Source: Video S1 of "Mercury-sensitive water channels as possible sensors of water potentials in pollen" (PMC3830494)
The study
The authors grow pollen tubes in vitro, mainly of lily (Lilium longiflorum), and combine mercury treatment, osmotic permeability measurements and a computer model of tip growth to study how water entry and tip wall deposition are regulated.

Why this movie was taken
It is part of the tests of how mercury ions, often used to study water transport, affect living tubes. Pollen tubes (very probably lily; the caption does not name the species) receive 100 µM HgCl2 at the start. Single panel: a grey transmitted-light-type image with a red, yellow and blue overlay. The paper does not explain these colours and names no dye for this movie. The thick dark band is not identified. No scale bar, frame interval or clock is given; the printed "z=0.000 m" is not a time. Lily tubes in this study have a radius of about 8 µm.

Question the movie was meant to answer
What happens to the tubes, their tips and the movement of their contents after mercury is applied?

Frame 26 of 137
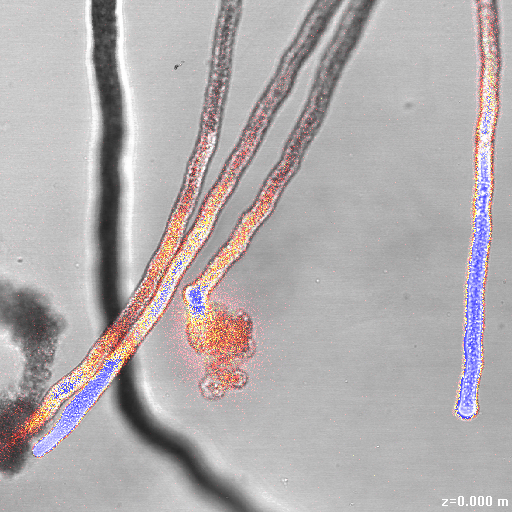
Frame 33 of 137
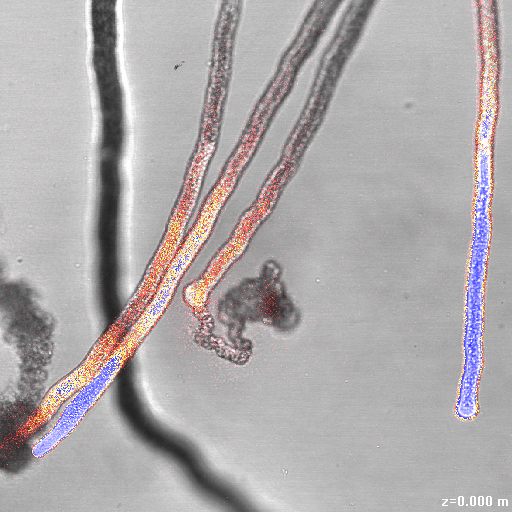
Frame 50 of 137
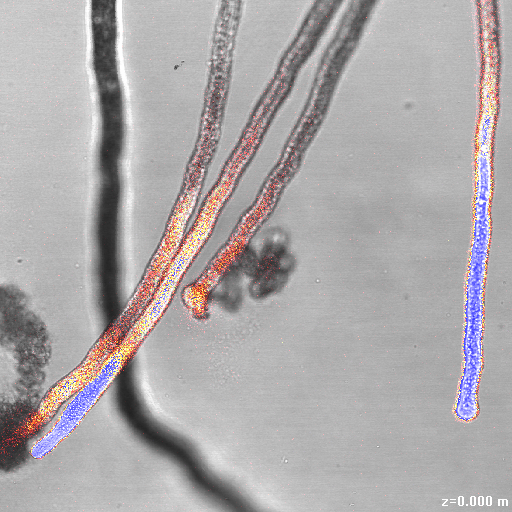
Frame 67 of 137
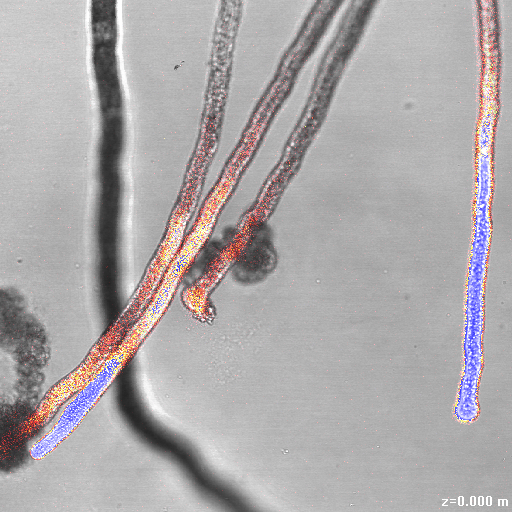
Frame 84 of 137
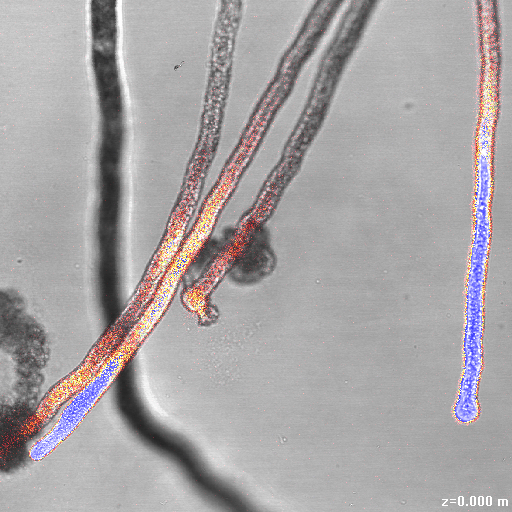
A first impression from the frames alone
Opened tubes discharge again after a pause, as if pressure rebuilds behind a plug. Seen: the short tube bursts between frames 25 and 26, nearly stops leaking, then a fresh plug of cytoplasm appears at its breach at about frame 48 and the strand parts. The isolated tube bursts between 92 and 93, slows to creep, then surges two to three tube widths tipward from about frame 120. The first burst tube (open since frame 19) also drains faster at 33-50 than before. Two delays are therefore similar, about 22 and 27 frames. Known: a cell part still closed by membrane and holding solute draws in water. Inference: coagulated cytoplasm blocks the breach, osmotic water entry upstream raises pressure and the block fails again. This would mean that some shank membrane still works as an osmotic barrier, and passes water, long after mercury and after rupture, which bears directly on the study's question. The tapered tube shows no clear second discharge by frame 137, but was followed for only about 43 frames after bursting. Two or three cells cannot establish a characteristic delay.

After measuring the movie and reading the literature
Two burst pollen tubes discharge a second time
After mercury bursts their tips, two of the four pollen tubes filmed nearly stop leaking and then push out more of their contents; what drives this second discharge was not tested.

A test that could settle the cause, varying osmolarity or measuring turgor in whole tubes, cannot be run on this movie. The two tests that could be run do not show that water entering the visible shank rebuilt the pressure.

What is seen is that two of four burst tubes discharge again after a pause. The isolated tube bursts between frames 92 and 93. Its granules slow to roughly 0-0.7 px/frame by frames 112-118, then accelerate over three frames to 6-9 px/frame. Overlay signal in the medium, down from 4431 to 74 per 10,000 px, rises again to 417, and a bleb opens at the neck. The short tube bursts at frame 26, slows sharply at frame 33, and at frame 48 shows a new plug while its old ejecta is thrown 23 px. Against it, its shank tracks poorly in that frame and no new soluble halo appears. Nearby debris, the dark band and another tube's ejecta are still. The first-burst tube only speeds up and the tapered tube does nothing similar in 43 frames. With delays of 22 and 27 frames, no common time can be claimed.

What is inferred is the cause. A breach blocked by congealed cytoplasm that later yields is the simplest reading. In the isolated tube, flow does not grow toward the tip: proximal/distal movement is 1.06 in the pause (21 pairs) and 1.49 in the surge (10 of 19 pairs, interval 0.96-2.21). A subset of frames gave 0.73-0.81, the opposite direction. Its width changes in the pause lie within quiet-period drift, and only one of four windows narrows beyond drift in the surge. The short tube does widen in its pause, by 0.22 and 0.36 px against 0.07 and 0.01 in an unburst neighbour, which favours rebuilding, but it does not clearly narrow at discharge. The group's earlier paper holds the shank impermeable except near tip and grain. Stored pressure upstream and osmotic recharge remain about equally likely.

The source paper's text as read, Figs 2-7, supplement and other videos treat bursting as a single event; its model drops turgor to zero. The nearest relative opened outside pollen is swell-burst cycling of lipid vesicles. Ten searches found no report of repeat discharge in pollen tubes. This is a modest observation in two cells, without a tested mechanism.

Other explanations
1. Pressure stored upstream (older tube or grain) is released as the plug slowly yields; no rebuilding. For: no tipward gain in T4 flow. Against: does not set the delay; T3 widening in its pause is unexplained. About 40%, T4 and T3.
2. Osmotic recharge of the grain, older tube or shank. For: T3 widening; the paper holds that Hg leaves an osmotically functioning membrane. Against: no T4 pre-inflation beyond drift; no narrowing at T3 discharge; the group's earlier model paper calls the shank impermeable except near the tip and at the grain, which if right excludes the visible shank. About 35%.
3. Outlet uncorked by moving ejecta, T3 only. For: ejecta leaves focus and the strand parts in f48-51. Against: plug and ejecta throw both start at f48, before parting at f50; order within f48 cannot be resolved. About 20% for T3; T4 has no strand.
4. Stage, medium or lamp disturbance. Against: still debris, band and neighbour ejecta; no glitch at f48 or f119-121. A very local current at T3 is not excluded. About 5%; open for the T3 step at f104.
5. Ordinary streaming. T1's rise starts from about its pre-burst speed of 1.0-1.2, so T1 is not counted. T4 granules were nearly still before bursting (about 0-0.1), so streaming is unlikely there, under 5%.

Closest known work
Nearest: PMC3830494 (source, opened): same cells, same movie, Hg bursting treated as one event with modelled turgor falling to zero. Left as new: in 2 of 4 tubes more contents come out after a pause. 
PMC3353927 (passages opened): same group's osmotic model and tip bursting; shank impermeable except a ~20 µm tip zone and a small zone at the grain; no repeat discharge in the passages found. 
PMC4197780 (passages opened; abstract): swell-burst cycles of lipid vesicles in a hypotonic bath. Same idea of repeated leakage after osmotic recharge; differs in wall-less vesicles with cycling shown directly. 
PMC2879413 (passages opened): maize tubes burst within seconds, explosive release; no later phase in passages found. 
PMC5745230, PMC5656841 (abstracts only): fungal septal pores plugged during cytoplasmic bleeding; no re-discharge in the abstracts.

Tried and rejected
Drift or stage shift; row glitches or lamp as trigger for f48 and f119-121. My earlier figure that three quarters of T4's flow comes from outside the field, taken from selected frames, withdrawn after the full-set test. My earlier statement that T4 narrows in its surge in three of four windows, cut to one of four after comparison with quiet-period drift. T4 220-300 width before the burst jumps between two solutions, so its quiet drift is unreliable. T3 windows at f48-51 with low correlation or negative sign not used for gradients. Shared delay rejected. Permeability from flux not attempted: no scale or clock in this movie; 2.03 s/frame is printed only in the other two.

